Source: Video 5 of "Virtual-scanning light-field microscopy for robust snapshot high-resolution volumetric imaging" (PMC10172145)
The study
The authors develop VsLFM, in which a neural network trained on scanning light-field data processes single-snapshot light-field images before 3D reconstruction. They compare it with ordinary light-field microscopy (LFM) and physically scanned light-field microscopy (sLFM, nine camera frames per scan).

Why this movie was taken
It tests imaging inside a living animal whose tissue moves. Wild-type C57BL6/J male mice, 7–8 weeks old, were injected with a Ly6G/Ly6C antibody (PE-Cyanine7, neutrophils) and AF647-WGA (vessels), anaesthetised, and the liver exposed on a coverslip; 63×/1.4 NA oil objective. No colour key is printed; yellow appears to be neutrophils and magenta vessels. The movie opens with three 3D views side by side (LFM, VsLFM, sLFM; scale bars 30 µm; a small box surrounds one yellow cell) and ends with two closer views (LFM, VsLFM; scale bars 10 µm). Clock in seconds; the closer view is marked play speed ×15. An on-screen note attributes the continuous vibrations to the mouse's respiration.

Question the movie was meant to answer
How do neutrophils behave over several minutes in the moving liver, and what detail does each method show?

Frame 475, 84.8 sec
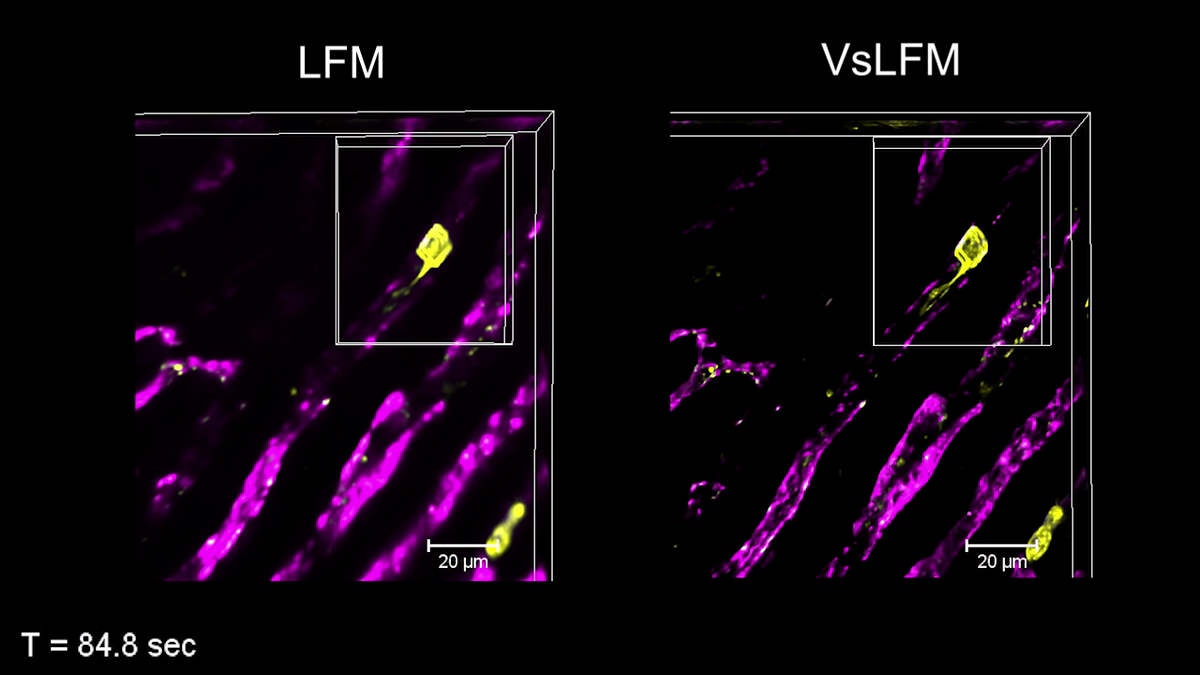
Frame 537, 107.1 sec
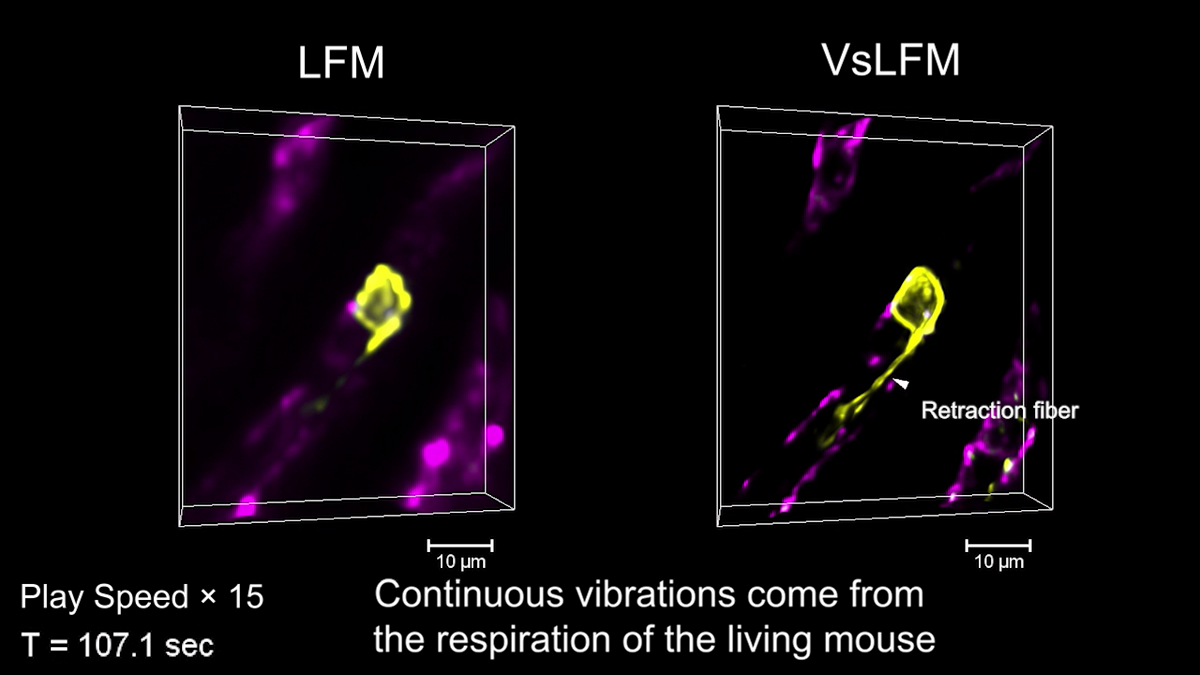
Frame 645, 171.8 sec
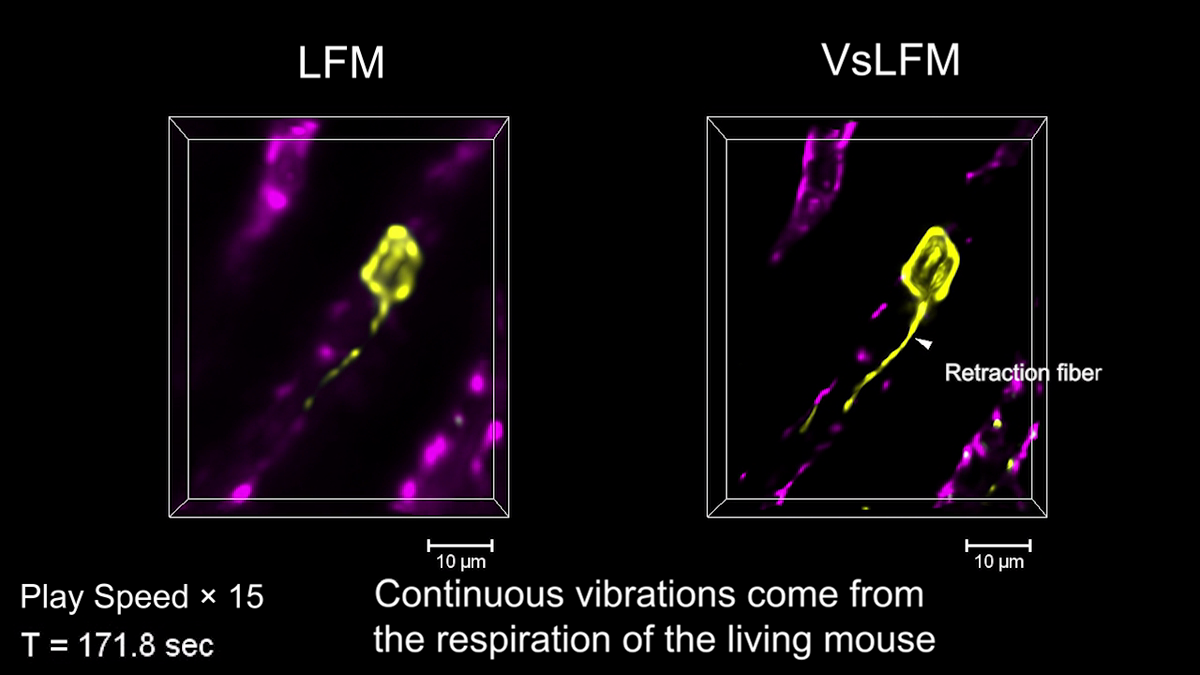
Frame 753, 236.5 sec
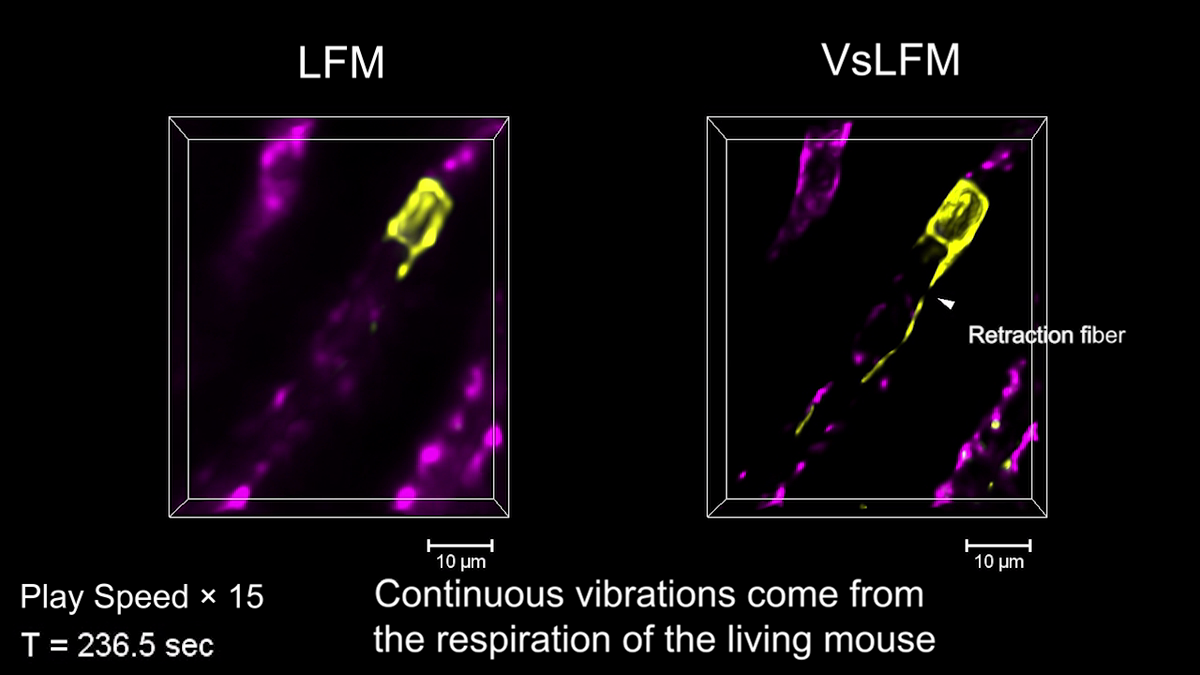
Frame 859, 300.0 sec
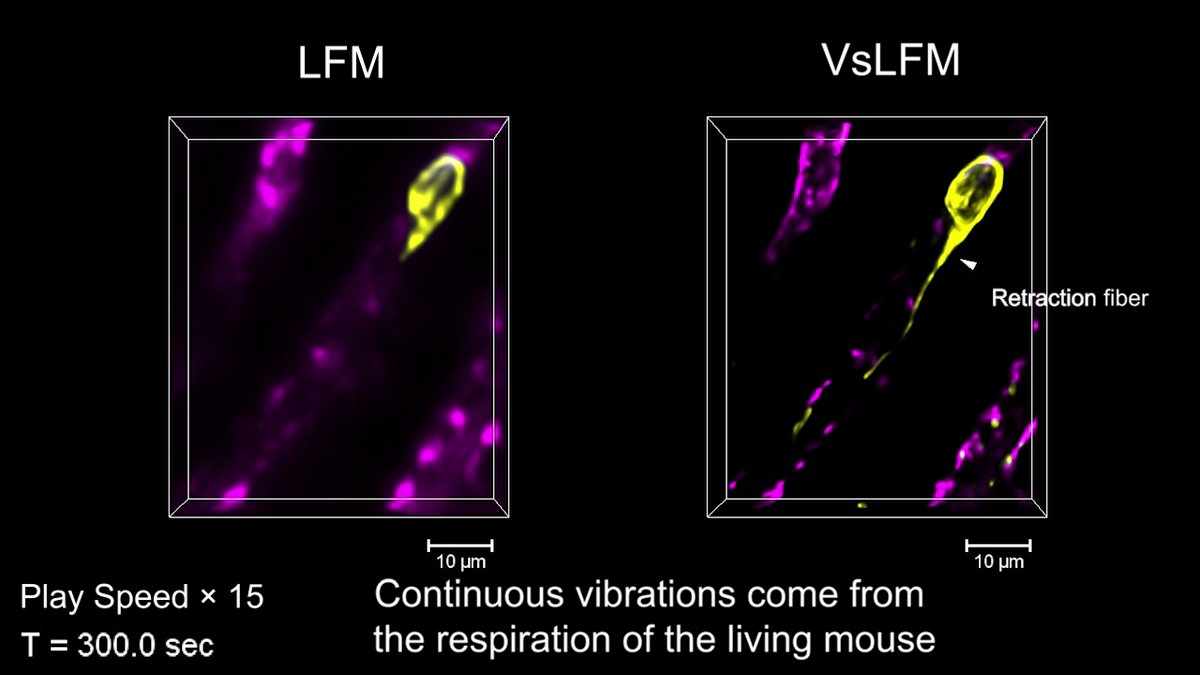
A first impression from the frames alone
A bead on the retraction fibre stays fixed while the neutrophil crawls away from it. Seen: in the LFM close-ups a spot of about 1 µm (near the resolution limit) starts at the end of the stalk at about 172 s. It then keeps its place to within roughly half a micrometre until about 256 s, while the body advances about 10 µm and the fibre on either side fades. A WGA spot lies next to it. The notes follow the far end and the detached piece, but not this mid-fibre bead. Inference: it may be a mid-fibre adhesion, membrane collected at such a site, or an early migrasome-like vesicle. Migrasomes form on retraction fibres in other work. A bead made by beading of a taut, mobile tether would be expected to drift. If it is an anchor, the rear hands its load to successive wall sites instead of one distal point.

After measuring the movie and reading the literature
Fixed bead on neutrophil trail: probably imaging artefact
In one movie of one crawling liver neutrophil, the bright dot that seems to stay put on its trailing thread is probably a longer real stretch of thread turned into a round, sideways-fixed spot by coarse light-field sampling, so it is not evidence for an anchor or vesicle.

A neutrophil crawling along a liver sinusoid leaves a thin retraction fibre. In the ordinary light-field (LFM) view a dot separates from its stalk at about 166-181 s and keeps its place to about half a micrometre until about 259 s, while the body moves 9.6 µm. This is one spot on one fibre. The first reader saw it correctly; the question is whether it is an anchor or vesicle.

What is missing comes first. There is no scanned view of this interval, no raw data and no adhesion or vesicle marker. A regular sampling lattice was not independently proved: eight spot columns give P = 0.059 against random placement, and WGA spots and Video 1 show no clear lattice.

What is seen is that the dot is unusually steady sideways. Its x varies by 0.28 px over 63 frames, while the fibre at those rows in VsLFM drifts left about 3.5 px per 100 frames and six of nine wall spots drift 1.4-2.4. To ask whether a real segment seen through plain blur would look like this, I blurred VsLFM. From frame 701 the blurred peak drifts -1.7 to -1.9 px per 100 frames and the dot -0.2, a difference excluding zero at three of three blur widths; earlier it does so at only one of three. A thresholded centroid instead gives nearly equal late drifts, so this evidence depends on the measure.

Against a pure artefact, the dot's movement along y follows the VsLFM segment (r about 0.7). VsLFM shows an elongated brighter stretch of 2-3 µm there, with fibre on both sides and gaps that deepen. Something real therefore lies under the dot. It is not round, and other trailing segments also hold their rows.

The best account is a real stretch of fibre turned by undersampled LFM into a round, sideways-fixed dot, with display threshold hiding its neighbours: about 65%. The paper describes aliasing and grid-like LFM artefacts, and its Fig. 2 shows smooth fibres made lumpy at an LFM resolution of 1.3-1.5 µm. That the microlens grid causes this dot is inferred, not tested. A plain blurred real segment is the main rival, about 25%. An anchor or a vesicle gets about 4% each.

In Video 4 one other neutrophil fibre shows no such lasting LFM bead. Real beads behind neutrophils in mouse liver are published with better resolution or markers. This dot adds no evidence for one.

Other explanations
(a) Real stationary 2-3 µm brighter stretch of fibre, simply blurred by LFM, as the main cause. For: VsLFM segment at the same rows; y co-movement r 0.71-0.73. Against: plain blur does not reproduce the x-lock (late window, 3 of 3 widths). Other trailing segments also hold their rows, so it is not special. About 25%.
(b) Mid-fibre adhesion or anchor. Against: the VsLFM fibre there moves sideways by about 0.6 µm, while most wall spots move somewhat less; the bead and segment creep along y late; the WGA spot named as neighbour, if it is the VsLFM one at (375,314), is about 1.8 µm away and itself drifts most. No adhesion marker. About 4%.
(c) Migrasome or retractosome-like vesicle. For: described on neutrophils in mouse liver. Against: elongated rather than round in VsLFM, no growth seen, size below LFM resolution, no marker. About 4%.
(d) Fixed WGA or autofluorescent spot. Against: signal is continuous with the fibre in VsLFM. About 1%.
(e) Pearl sliding with the cell. Against: the body moves 9.6 µm, the VsLFM segment under 1 µm. About 1%.

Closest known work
Nearest for the artefact: PMC10172145 (source, passages read) names LFM aliasing and grid-like artefacts; it does not discuss this spot. PMC8316327 DiLFM (passages read): block and grid artefacts from low LFM sampling; different samples.
Nearest for the biology: PMC11994454 csLFM (passages read): fibre breakage and strings of retractosomes behind neutrophils in mouse liver, Ly6G and WGA; a lower-resolution light-field mode there shows sub-micron beads as several microns wide. Same cell, organ and labels; differs in resolving real beads.
PMC11251984 (passages read): Ly6G-positive neutrophil migrasomes about 1 µm, with markers and knockout, absent here.
PMC9950420 (passages read): swellings on retraction fibres, stabilised by Tspan4; able to move along the tube in a model system.
PMC4928115, PMC8230032 (abstracts only): load-bearing tethers of rolling neutrophils.
Left as new: nothing established; only an unproven stationary brighter stretch on one fibre.

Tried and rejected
Scripts failed on imports and NaN tracking. First whole-field lattice search was uninformative. Lattice claim weakened: random-placement P 0.059 for 8 columns; WGA spots R 0.12 and Video 1 R 0.09 in LFM; VsLFM fibre peaks also give 0.33 and VsLFM WGA spots 0.27-0.32 at similar periods. WGA spots correlate too little with fibre motion to be a point-source control (medians 0.19 LFM, 0.07 VsLFM); in LFM they jitter more in x (median sd 1.44 px) than the bead, so locking is not general to all LFM spots. Thresholded VsLFM centroid, late window: x drift -0.46 against bead -0.21, y -4.96 against -3.99, nearly equal, which goes against an artefact; the blurred-peak version gives -1.7 to -1.9 in x and does separate them, so the result depends on the measure. Whole-window bootstrap barely excluded zero (0.09 to 3.79). My earlier 85% was too high and is lowered.

